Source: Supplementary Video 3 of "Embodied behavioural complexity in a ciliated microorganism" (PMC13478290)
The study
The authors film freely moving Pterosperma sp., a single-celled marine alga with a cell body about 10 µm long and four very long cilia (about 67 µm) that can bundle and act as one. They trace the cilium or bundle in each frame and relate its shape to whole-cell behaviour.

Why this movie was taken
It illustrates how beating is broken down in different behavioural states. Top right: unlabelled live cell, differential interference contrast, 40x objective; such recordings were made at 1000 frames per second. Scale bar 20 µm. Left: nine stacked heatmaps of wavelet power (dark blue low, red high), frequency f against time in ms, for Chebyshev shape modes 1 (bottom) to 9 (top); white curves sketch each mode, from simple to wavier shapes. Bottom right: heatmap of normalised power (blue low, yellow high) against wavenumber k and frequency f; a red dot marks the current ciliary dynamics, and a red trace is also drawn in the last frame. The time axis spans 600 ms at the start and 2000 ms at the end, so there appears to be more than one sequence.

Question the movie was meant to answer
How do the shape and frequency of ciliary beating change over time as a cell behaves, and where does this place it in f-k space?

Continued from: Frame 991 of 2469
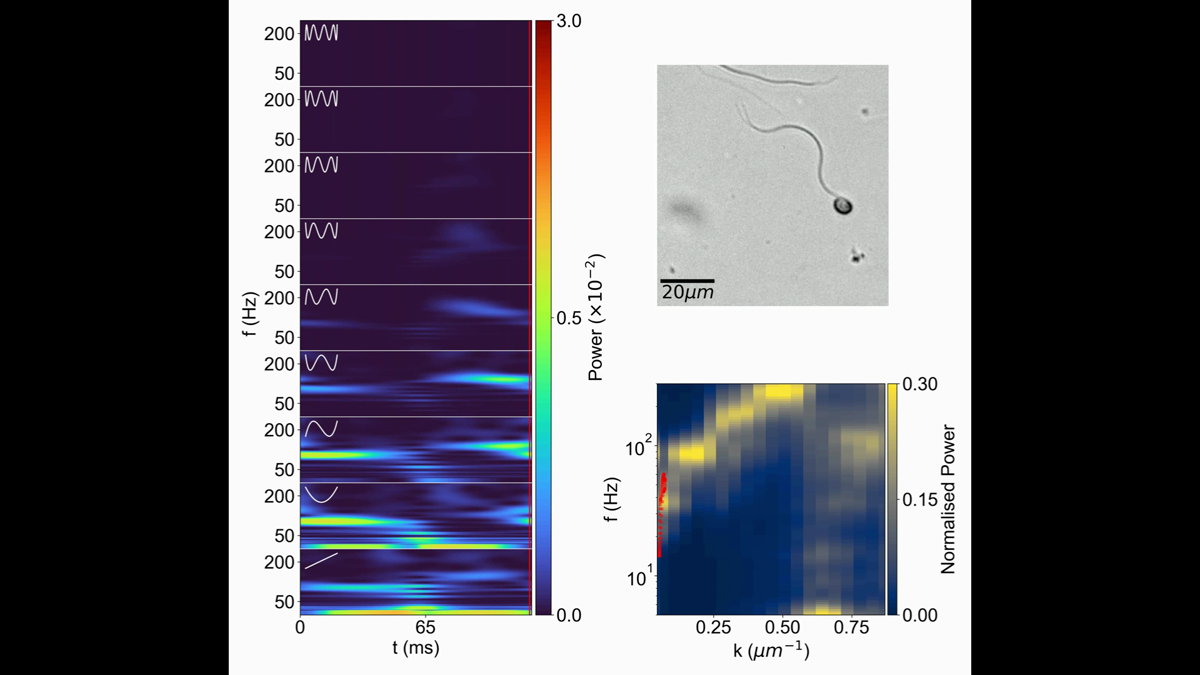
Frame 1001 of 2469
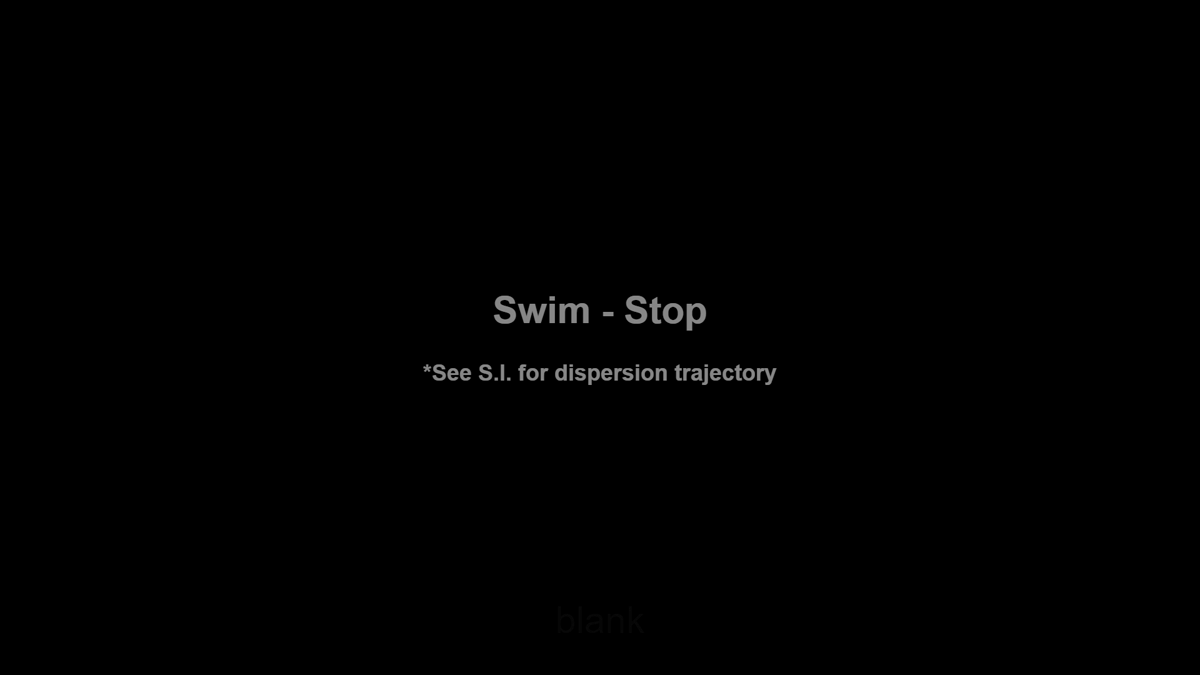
No cell is visible in this interval: the reorientation sequence ends with Pterosperma swimming off on its new heading, and a "Swim - Stop" title introduces another behaviour. That cell's beat near 135–140 Hz was still running at the cut, so it was not seen to stop.

Stopping should be mechanically simple. For a body this small, viscous drag would end coasting within microseconds, over only nanometres, so the cell needs no brake: it halts once its cilia give no net thrust. That could happen in two ways. If dynein-driven sliding ceases or locks, the cilia should hold a fixed shape and power should vanish across the shape modes. If the beat instead shrinks to very shallow ripples, weak fast power should persist in the wavier modes, as in the earlier slow gait. The title refers elsewhere for the "dispersion trajectory", probably the path through f–k space, so the spectra and cilium shape may have to separate these.

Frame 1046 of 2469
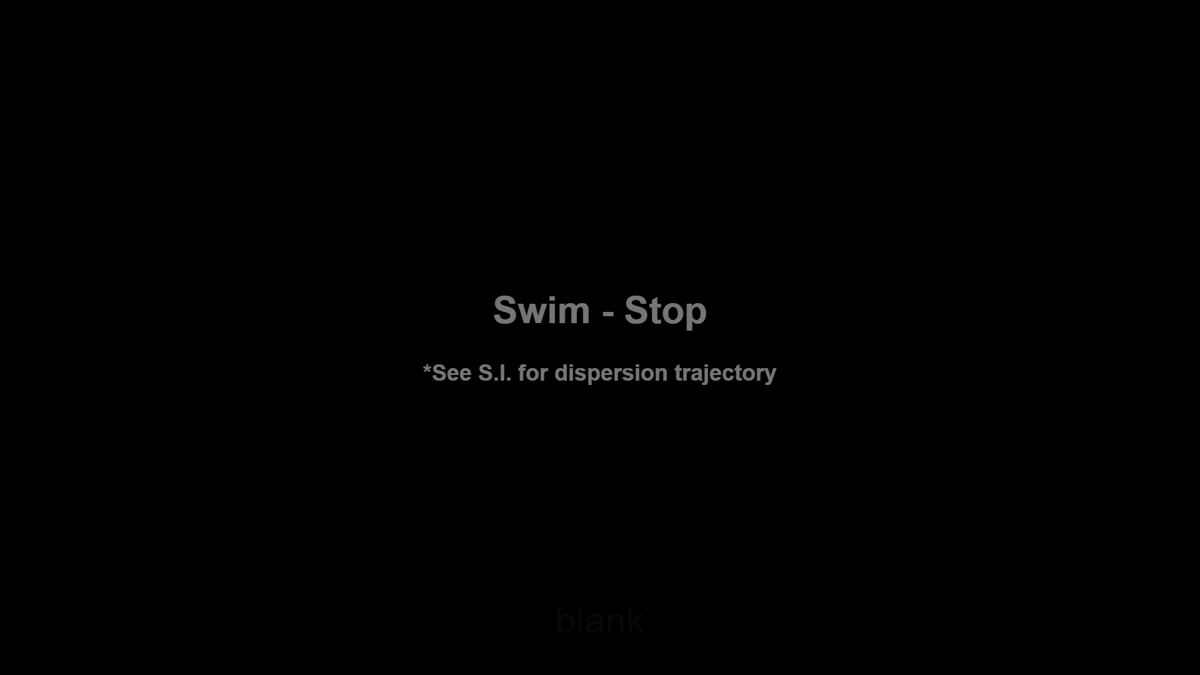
Pterosperma remains out of view: the "Swim - Stop" title only brightens and begins to fade, so this interval adds no evidence of how the cell halts.

How the last bends disappear could help separate the possible causes. If the base simply stops launching new bends, those already on the bundle should run off the tip. At the 3–4 mm/s wave speed inferred from forward swimming, a 67 µm bundle would clear in about 20 ms. If dyneins instead lock along the whole length, the bends should freeze in place. If they let go everywhere, elastic axonemes should straighten against the water, probably within tens of milliseconds. A curved shape held for longer would therefore suggest active dyneins, or a built-in curvature, rather than passive relaxation. None of these has yet been observed.

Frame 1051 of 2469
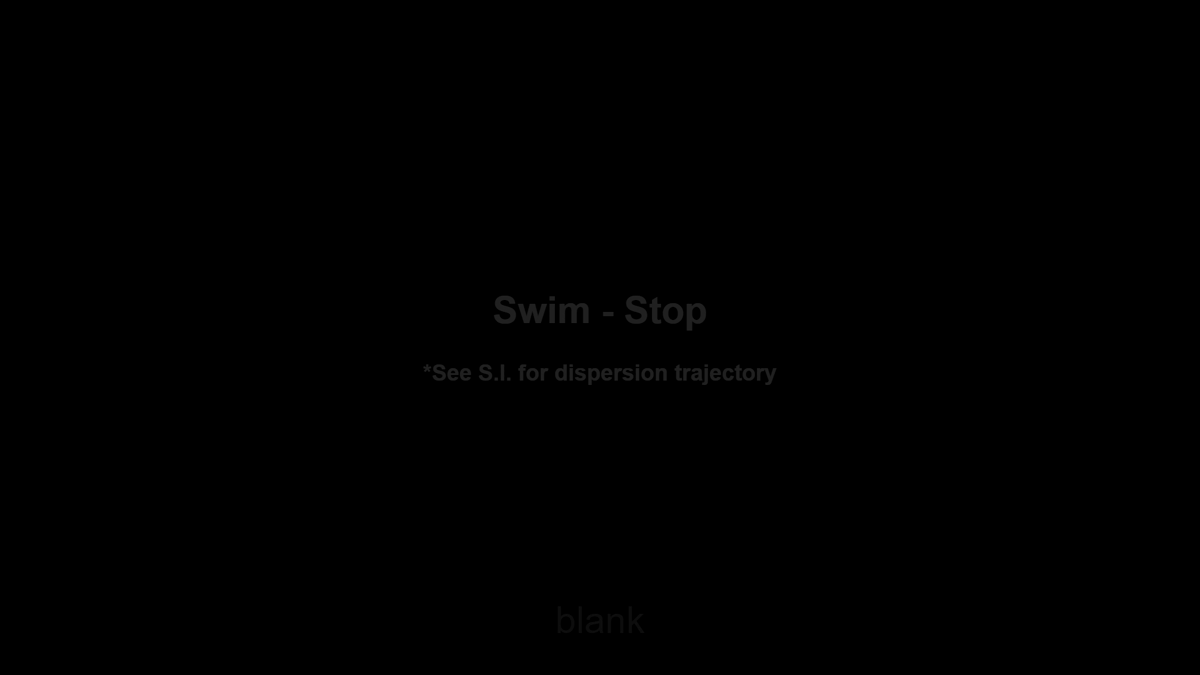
Pterosperma is still out of view: the "Swim - Stop" title only fades further, so this interval shows neither swimming nor stopping, and the ideas about how the cilia fall silent remain untested.

One benchmark will help when the cell returns. A body about 10 µm across should diffuse only about 0.4 µm in a second in water, and the long cilia would reduce this further. A truly idle cell should therefore look almost fixed beside one swimming at hundreds of µm/s. A slow, steady drift after the stop would point to background flow, sinking or weak residual beating. Free particles or neighbouring cells drifting the same way would favour flow, while persistent fast power in the wavier shape modes would favour a beat that has become shallow without ceasing.

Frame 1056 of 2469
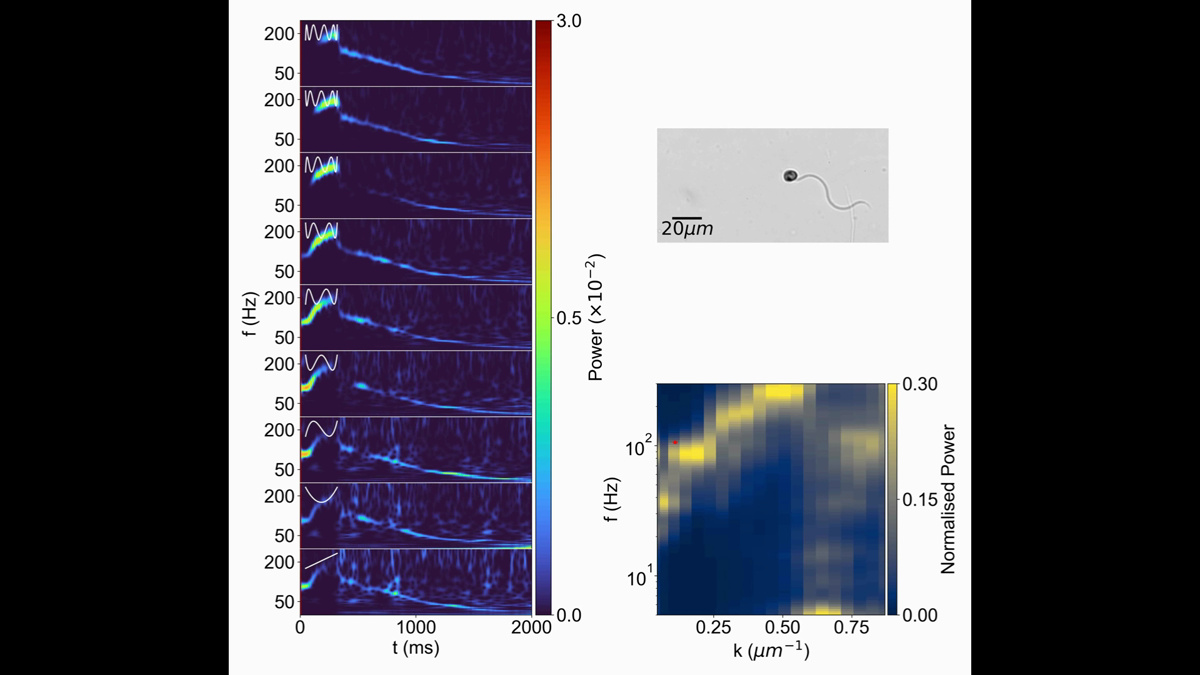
The new sequence opens with a Pterosperma cell in the swimming form of its beat: its bundle trails from the body in one broad S-shaped wave. No motion can be judged yet, but the spectra already cover the full 2 s. The rhythm starts near 105 Hz, strongest in modes 3 and 4, then climbs toward 200 Hz by about 300 ms as power moves to modes 5–9. This repeats the switch to a fine ripple seen in forward swimming.

Near 330 ms the strong beat collapses within tens of milliseconds. A weak rhythm remains, near 125 Hz, and glides down to roughly 10 Hz by 2 s across nearly all modes. Stopping may therefore have two steps: abrupt loss of most bending, then slow run-down of residual dynein activity, perhaps under calcium or phosphorylation control. Complete locking looks less likely, since a fixed bundle should lose this rhythm. Camera vibration would probably not drift in frequency so smoothly. Whether the body halts at the collapse remains to be seen.

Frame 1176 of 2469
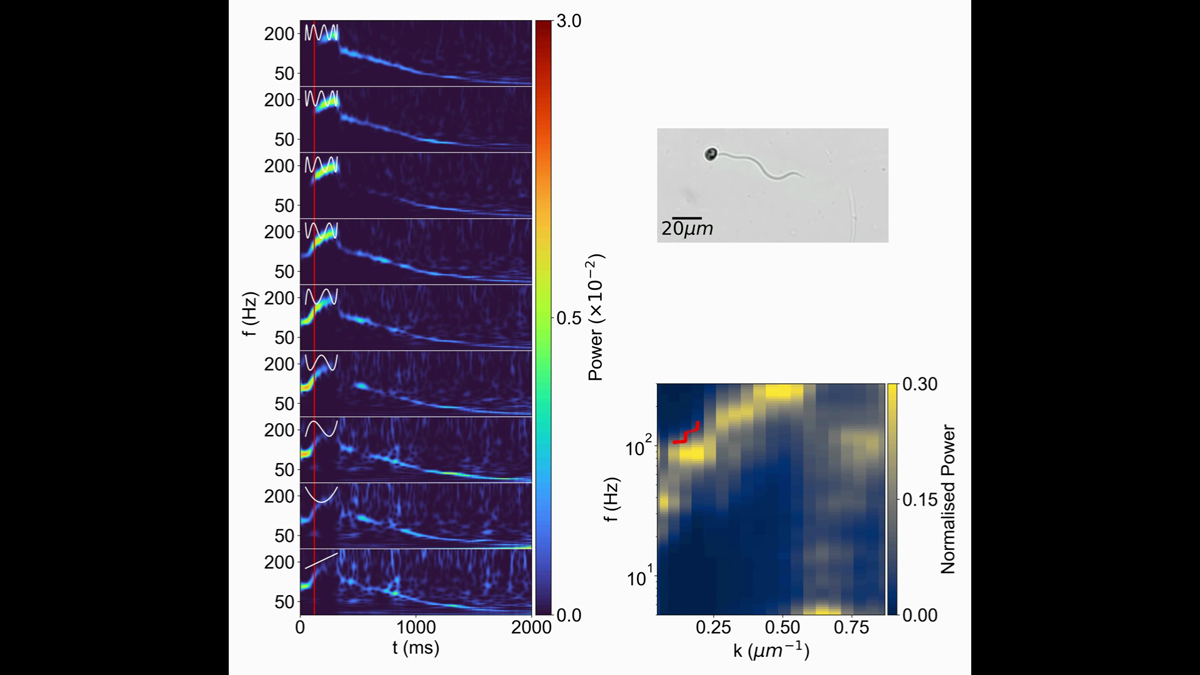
The cell is changing down from its fast gait, as in the forward-swimming sequence, while the beat itself quickens. It swims body-first at about 500–600 µm/s for the first 60 ms, then slows steadily to about 300 µm/s by 120 ms. Meanwhile the f–k trace climbs from about 106 to 150 Hz, and k rises from roughly 0.11 to 0.20 µm⁻¹, so the wavelength falls from near 57 to 32 µm.

Wavelength starts shortening before frequency rises, though the trace moves in coarse steps. By the end the bundle is nearly straight close to the body, with deeper bends farther out. Because bends have been seen to travel tipward, the base is probably now launching shallower ones while older, larger bends leave. That would explain the lost thrust and points to dynein regulation changing near the base. The cilia stay bundled, and the cell has not stopped.

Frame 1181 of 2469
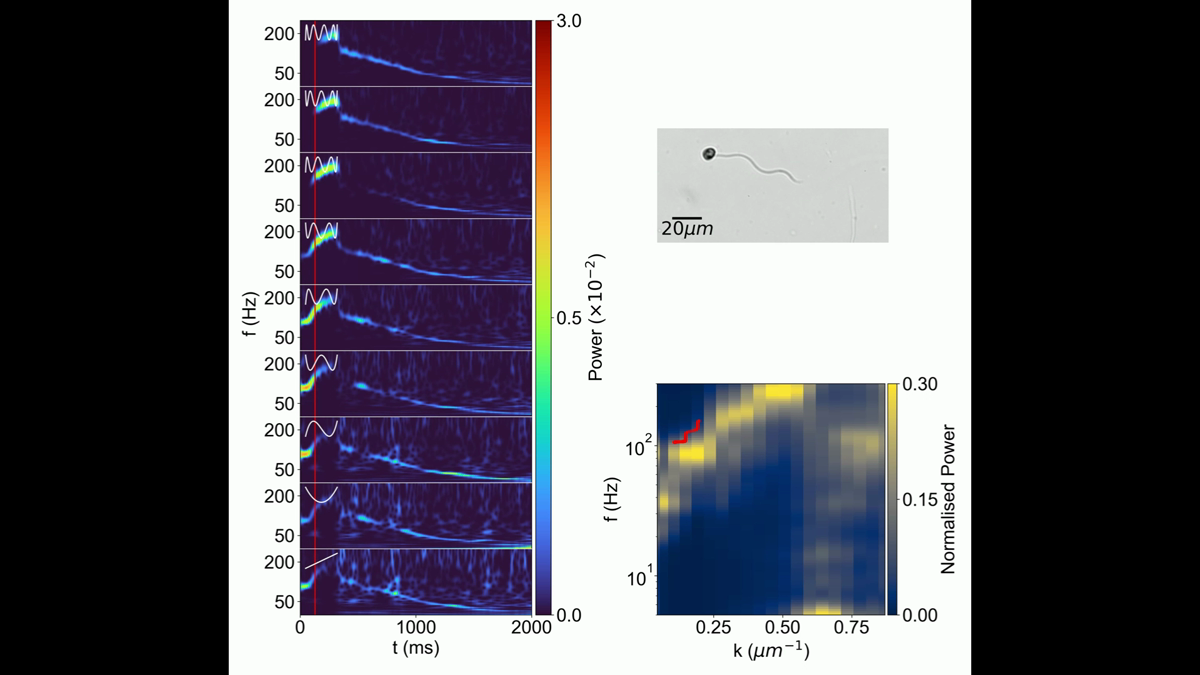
Pterosperma keeps moving down into its finer, faster gait as its bends grow shallower step by step. In about 5 ms the body advances 1.5–2 µm, near 300 µm/s. The largest bend still spans about 12 µm from crest to trough, down from about 14, and a new short bend now carries the tip the other way.

A comparable bend now lies several micrometres closer to the body, which could suggest a wave running backward. That would need a beat of only about 40–50 Hz, and the spectra show no strong band there. At the measured 150 Hz or so, the cell completes about three-quarters of a beat, so the old bend more likely moved on toward the tip while a new one followed from the base. Tipward waves also fit the body-first swimming.

Frequency and wavenumber imply a wave speed near 5 mm/s, faster than in the first sequence. Dyneins are still driving a vigorous beat.

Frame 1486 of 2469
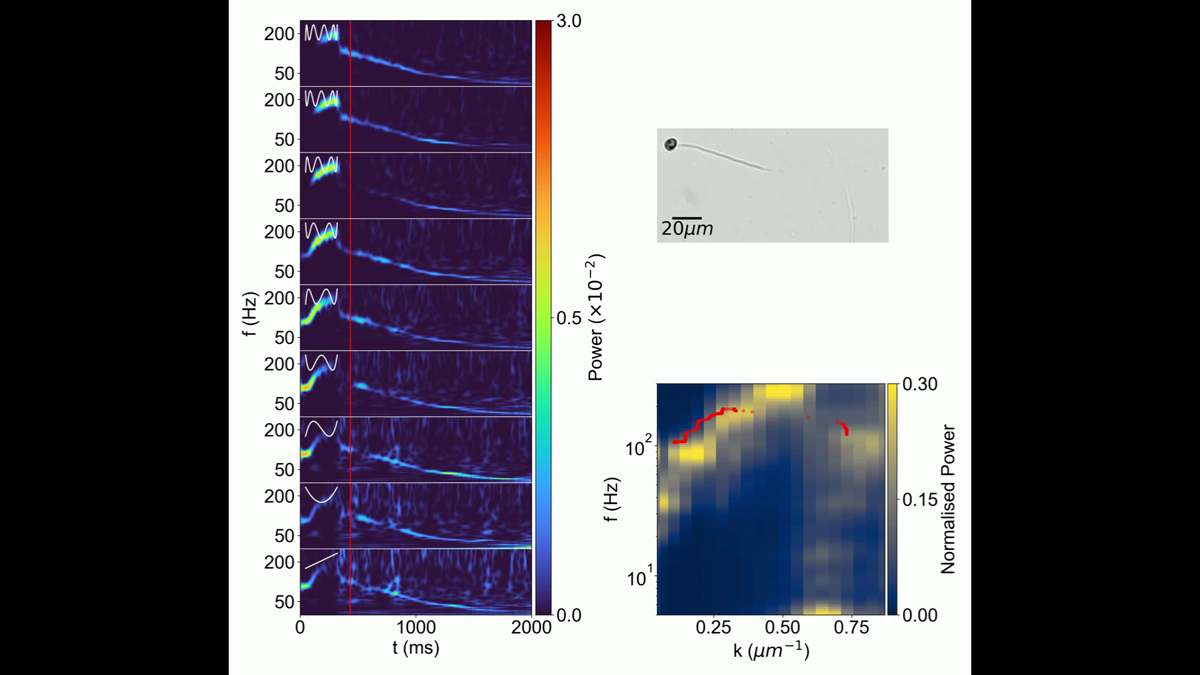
The cell has stopped swimming, but its cilia have not fallen silent. It throttles down body-first from about 210 µm/s just after the last note to roughly 150, 110 and 40 µm/s over successive 50 ms stretches. By about 330 ms it has halted, and it moves less than about 1 µm over the next 100 ms.

Before the halt the beat still quickens, reaching about 190 Hz at k near 0.3 µm⁻¹, while its bends flatten. Implied wave speed stays near 4 mm/s, so falling amplitude probably costs the thrust. The last sizeable bends fade over roughly 40 ms, leaving the bundle almost straight as the strong spectral bands collapse.

What remains is a fine ripple running along the bundle, only about 0.2 µm to either side and with a wavelength near 11 µm. The f–k trace agrees in frequency, falling to roughly 125 Hz at k near 0.73 µm⁻¹, though that implies bends nearer 9 µm. Five or six of these waves fit along the cilia, more than mode 9 describes, which probably explains the weak power spread over many modes. Waves this shallow should push only a few micrometres per second. Dyneins therefore appear neither locked nor off; the cell seems to idle with bending cut to a minimum. In another alga, Pyramimonas octopus, stopped cells also keep minute flagellar oscillations [PMC7616082].

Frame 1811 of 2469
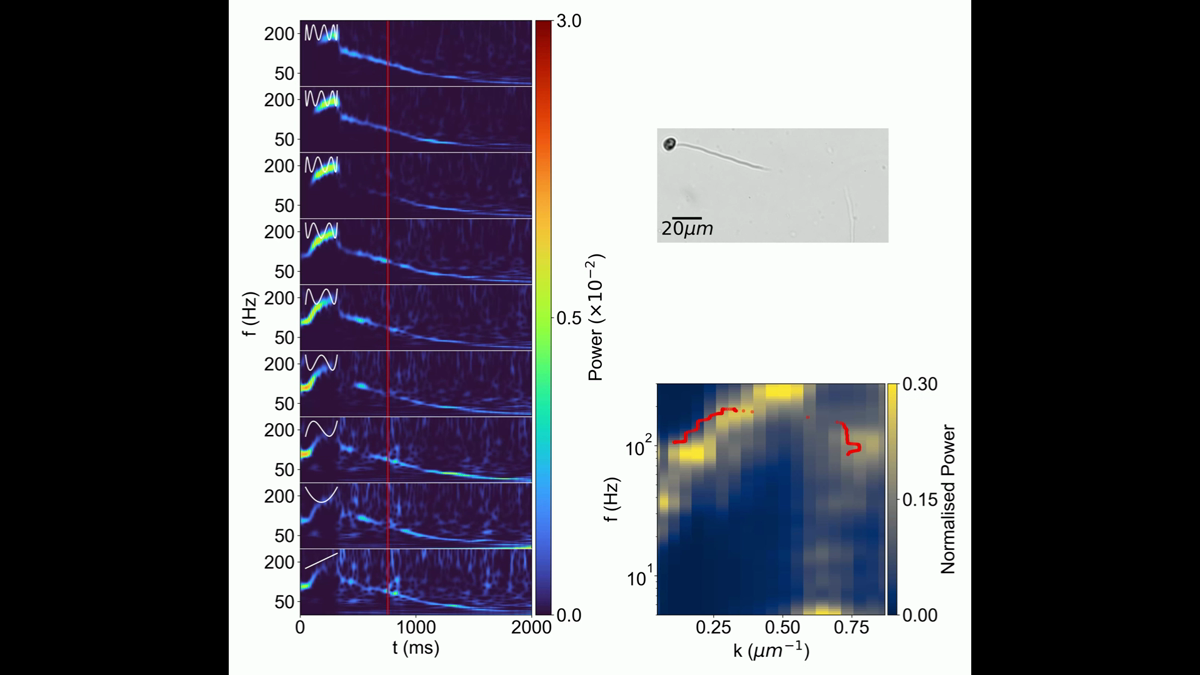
Pterosperma stays parked while the fine ripple keeps running along its outstretched bundle. The ripple holds an amplitude of about 0.17 µm and a wavelength near 11 µm, and its frequency glides smoothly from about 125 to 87 Hz. Toward the end, where the images resolve its direction best, it clearly travels from base to tip, as the swimming bends did; the faster part fits the same direction.

During swimming, frequency and wavenumber rose together. Here frequency falls while wavelength and amplitude barely change, so the idling wave is slowing rather than fading, and the swimming gait is not simply running in reverse. A coherent wave moving along the bundle is hard to obtain from outside vibration, so active dyneins probably drive it, each switching sides over very little sliding. Why the pace drops is unknown; declining calcium or another activating signal is one guess.

Over about 325 ms the body creeps forward by about 0.7 µm, or 2 µm/s. Such shallow waves could push about that much, but drift and diffusion are similar in size. A gentle curve near the base persists far longer than passive relaxation should take, suggesting built-in curvature or a weak, steady dynein bias beneath the ripple.

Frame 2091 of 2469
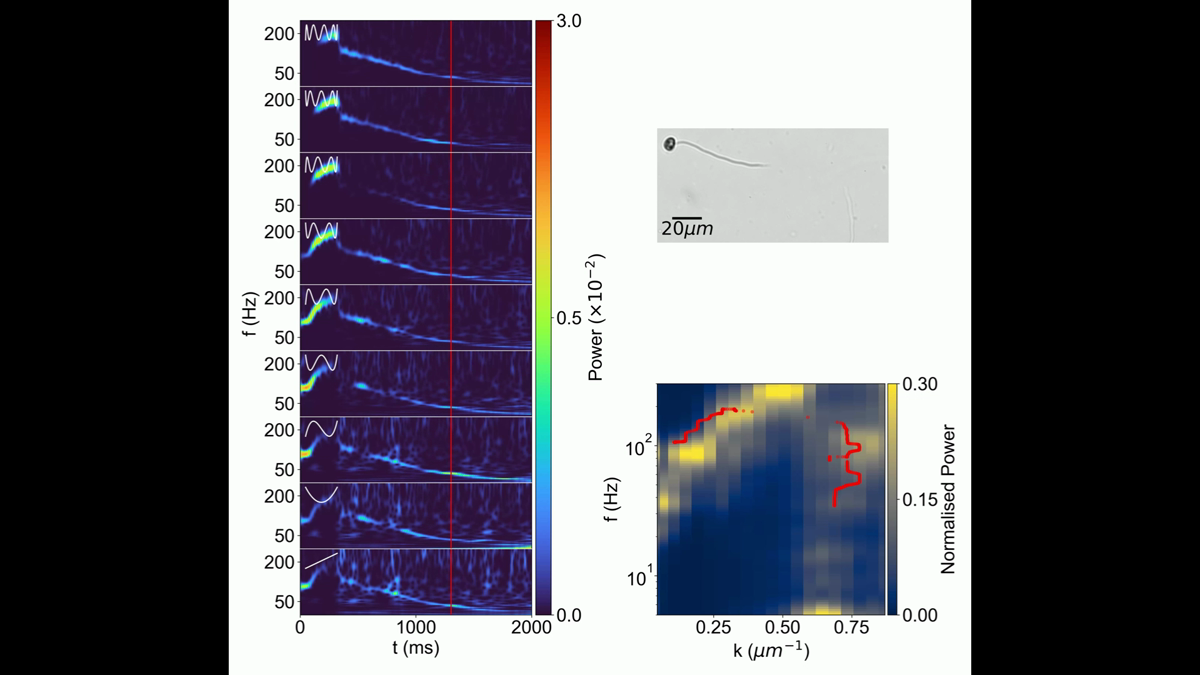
The cell remains parked, but its bundle changes from one held posture to another while the ripple keeps running. Between about 820 and 1020 ms the outer part swings sideways by roughly 2–3 µm and the inner part bows about 1 µm the opposite way, so the bundle gains a gentle double curve. It keeps this shape for almost 300 ms while the body stays in place and at most tilts slightly. The neighbouring filament barely shifts, so flow is unlikely. A slow change in dynein bias could reset the resting shape without producing thrust, although a small roll of the cell or a slipped surface contact could look the same.

The ripple crosses this change without a break. It still travels from base to tip at about 0.17 µm amplitude, and it slows from about 87 to 35 Hz as its wavelength lengthens only slightly, toward 12 µm. Posture and ripple therefore appear to be set separately: a slow, whole-bundle curve and a small local oscillation that propagates over whatever shape the bundle holds. Brief broadband power in the simplest modes near 800–850 ms fits the start of the posture shift.

